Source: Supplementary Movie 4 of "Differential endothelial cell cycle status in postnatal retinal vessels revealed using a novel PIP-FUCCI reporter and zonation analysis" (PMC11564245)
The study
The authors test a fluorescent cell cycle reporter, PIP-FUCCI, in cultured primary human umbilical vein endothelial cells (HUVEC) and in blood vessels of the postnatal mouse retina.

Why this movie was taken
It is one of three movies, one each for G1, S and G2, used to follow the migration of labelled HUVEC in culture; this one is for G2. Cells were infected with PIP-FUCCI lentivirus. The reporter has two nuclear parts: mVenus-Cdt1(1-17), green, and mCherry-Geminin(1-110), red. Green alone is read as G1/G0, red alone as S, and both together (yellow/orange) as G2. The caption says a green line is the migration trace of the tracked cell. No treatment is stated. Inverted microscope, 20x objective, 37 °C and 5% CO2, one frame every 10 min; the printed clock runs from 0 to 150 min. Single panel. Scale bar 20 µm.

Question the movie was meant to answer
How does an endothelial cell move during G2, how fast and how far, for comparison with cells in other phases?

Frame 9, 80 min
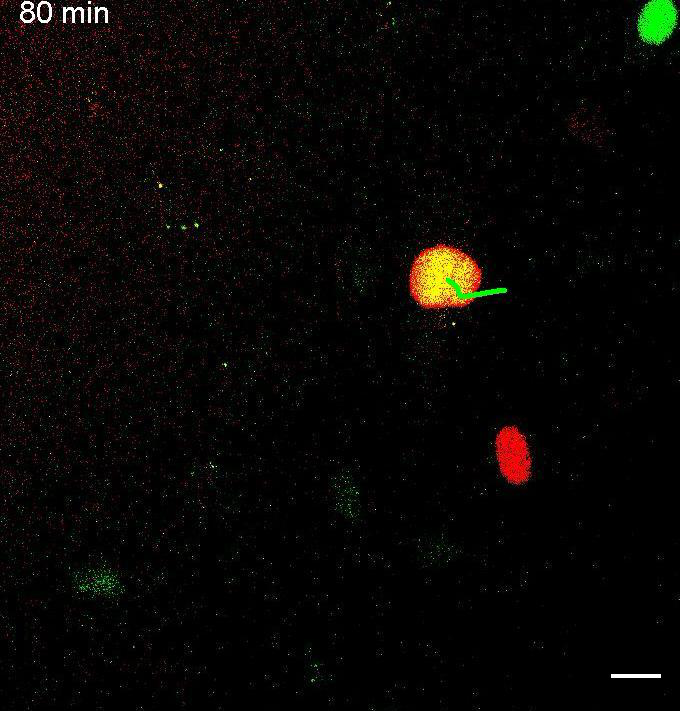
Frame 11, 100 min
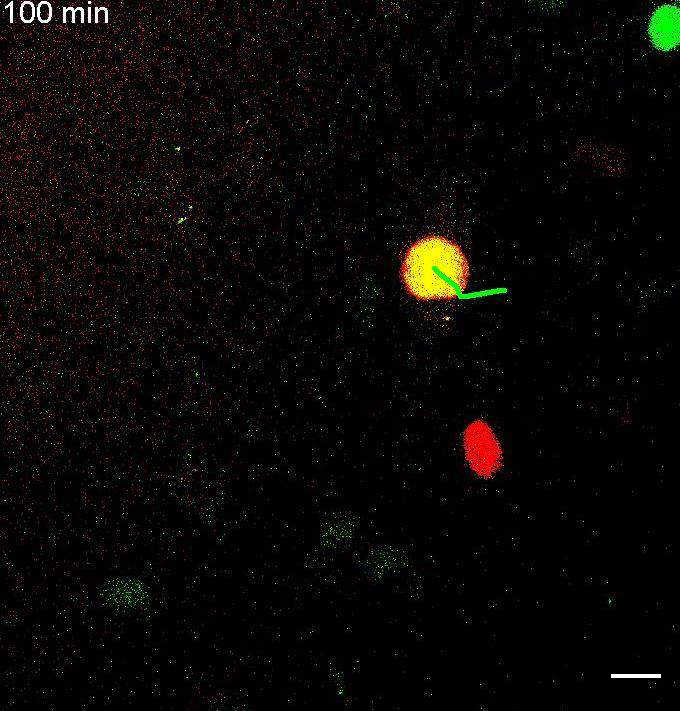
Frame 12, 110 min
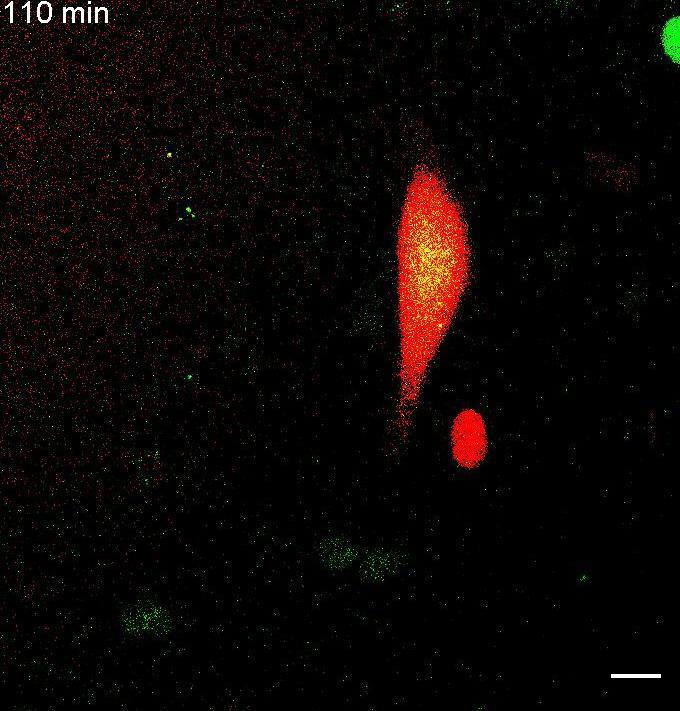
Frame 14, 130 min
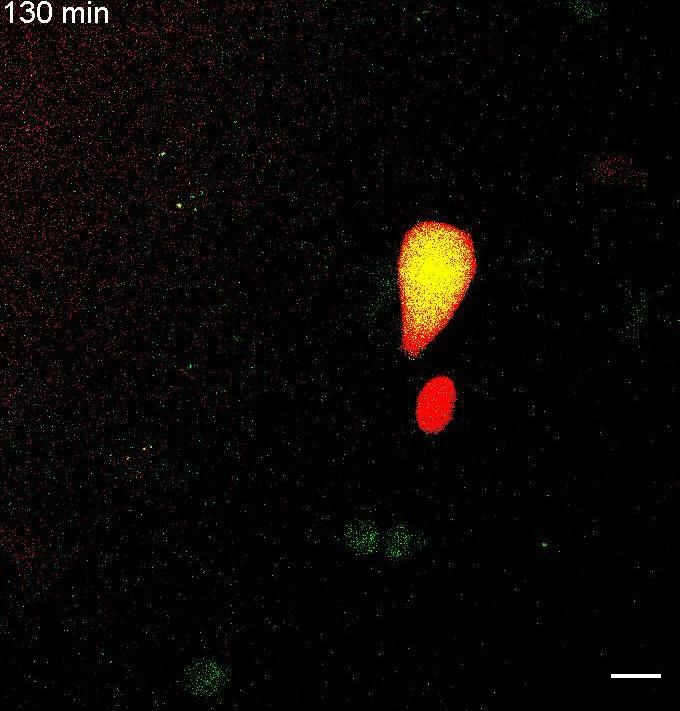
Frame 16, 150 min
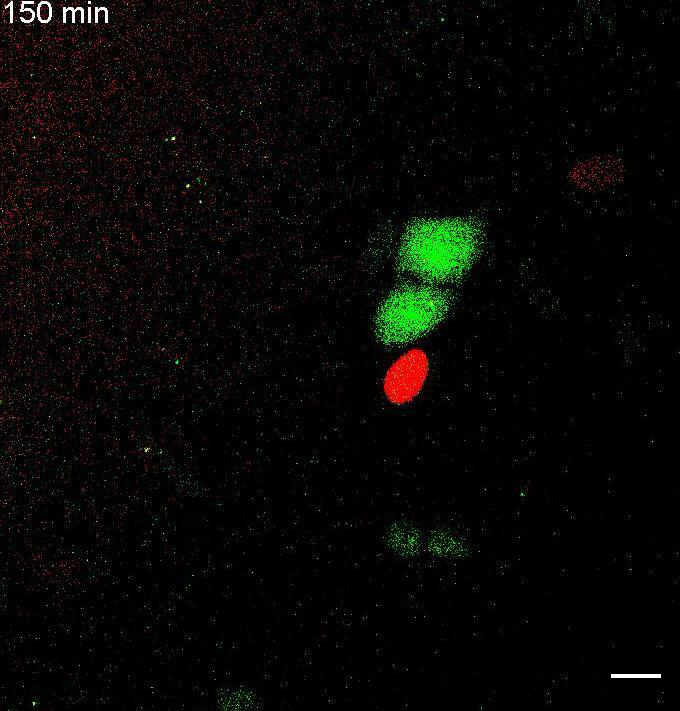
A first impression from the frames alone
Mitosis with little rounding in a very elongated endothelial cell. Seen: reporter fills a body over 100 µm long at 110 min, which shortens over 30 min yet is still about 49 by 30 µm and pear-shaped at 140 min, then divides by 150 min. Known: cultured HUVEC usually become near spherical by metaphase, whereas elongated endothelial cells can divide while keeping part of their interphase shape. Inference: this may be such a shape-retaining mitosis in plain 2D culture, with late or weak adhesion release. Reporter overexpression or flanking cells could also hinder rounding.

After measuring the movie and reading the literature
Long endothelial cell divides before fully rounding up
A blood vessel lining cell about 100 µm long drew itself in to about 50 by 32 µm within 30 minutes of starting mitosis, and was still pear-shaped in the last picture before it split in two, so it rounded a lot but was not seen to become a ball.

The test that would settle the claim, faster imaging with chromatin and membrane labels, cannot be run on this file. Ten unsampled minutes precede division, and metaphase is never identified.

Until the nuclear envelope opens, the tracked HUVEC shows only its nucleus. At 110 min the reporter floods the cell and reveals a spindle-shaped body about 98 µm long and 31 µm wide (86-117 µm by threshold). Its length then falls to 79, 56 and 50 µm while its width stays at 30-32 µm. At 140 min it is pear-shaped, aspect ratio 1.55, with geminin still bright; at 150 min geminin is almost gone and two daughters are present.

The first reader's numbers are right, but 'little rounding' is not: the cell halves its length and loses about three quarters of its excess elongation. It had not become a sphere by the last undivided frame. A brief round stage afterwards is not excluded.

The cell is not exceptional. Of six scorable divisions in four movies, four end above aspect ratio 1.3: this one (1.55) and three in Movie 2 (1.34, 1.51, 1.54). One of these may already be in anaphase, and one is cut by the image edge earlier. Two are nearly round: Movie 1's opening mitosis (about 1.2) and a faint Movie 3 cell. A Movie 2 crescent keeps 2.5-2.7 until its signal vanishes, but its daughters were not found, so it is not counted.

Several results go against shape-retaining mitosis. Two cells that were not elongated at envelope breakdown were also unround at the end, so length is not shown to be the cause. The body axis turned from 5° to 27° before division at 24°, so division follows the late axis rather than the initial one. In favour, the daughter at the tapered end is smaller (about 0.75), but that is one cell in one frame.

The paper uses the movie for migration and shows this cell only at 100 min; no comment on mitotic shape was found. The closest study describes isomorphic endothelial division in vivo, in 3D and under ROCK inhibition, and says human endothelial cells in 2D reach an aspect ratio near 1. Incomplete rounding in 2D is described in other cultured cells, with division along the retained axis, and in a minority of cancer cells.

Verdict: a real, modest example of slow or incomplete rounding. The cause, including adhesion release, is untested.

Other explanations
1. Full rounding hidden between 140 and 150 min, about 30%. For: AR was still falling (1.81 to 1.55). Against: geminin loss, anaphase and furrowing must share those 10 min (inference). Deciding test: faster imaging; cannot be run on this file.
2. Shape-retaining (isomorphic) mitosis, about 8%. For: long tapered shape, smaller daughter (about 0.75) at the tapered end. Against: about 75% of excess elongation lost, length halved, body axis turned by about 22° before division. Daughter ratio is one projected frame in one cell; other movies' daughters were too faint to measure.
3. Frame 15 already in anaphase elongation, about 7%. Against: still shortening, mCherry bright. Not testable without chromatin.
4. Neighbours or reporter overexpression: not testable. A labelled nucleus nears the lower tip in frames 14-16; unlabelled cells cannot be seen. A dim reporter cell also ended unround (frame 69), though perhaps in anaphase.
5. Threshold or display artefact: rejected for shape.

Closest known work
PMC7619237 (opened), nearest: endothelial tip cells in vivo, and human EC in 2.5D/3D or with ROCK/myosin inhibition on micropatterns, divide isomorphically; human EC in 2D 'robustly' reach metaphase AR about 1 (n=60). Same: elongated EC, tapered side gives smaller daughter. Differs: untreated 2D HUVEC, AR about 1.5 at 10-min sampling, most elongation lost, metaphase not identified.
PMC12193269 (opened): cultured cells in 2D, some failing to round fully (metaphase AR >1.2) and dividing along the retained axis. Same phenomenon; not HUVEC.
PMC4872764 (opened): under 10% of HT1080 and under 5% of MDA-MB-231 cells on 2D divide with AR >1.1; far more in 3D. Cancer cells, 2-min imaging.
PMC9106588 (search result only): adhesion disassembly by kindlin degradation is needed for rounding; mechanism not tested here.
Left as new: only an example in untreated 2D HUVEC, at coarse sampling.

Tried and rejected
Threshold artefact (frame 15 AR stays 1.51-1.56). Pre-breakdown outline from cytoplasmic haze: too noisy, no interphase length obtained. Daughters of the Movie 2 crescent and upper-edge body: not found after smoothing, so not counted. Movie 1 scale is doubtful (nuclei 53-60 µm long by its bar; Fig. 1B bar is 20 µm), so only ratios used. Link between elongation and poor rounding: not seen in the cells counted. Two literature searches gave no case in untreated 2D HUVEC.

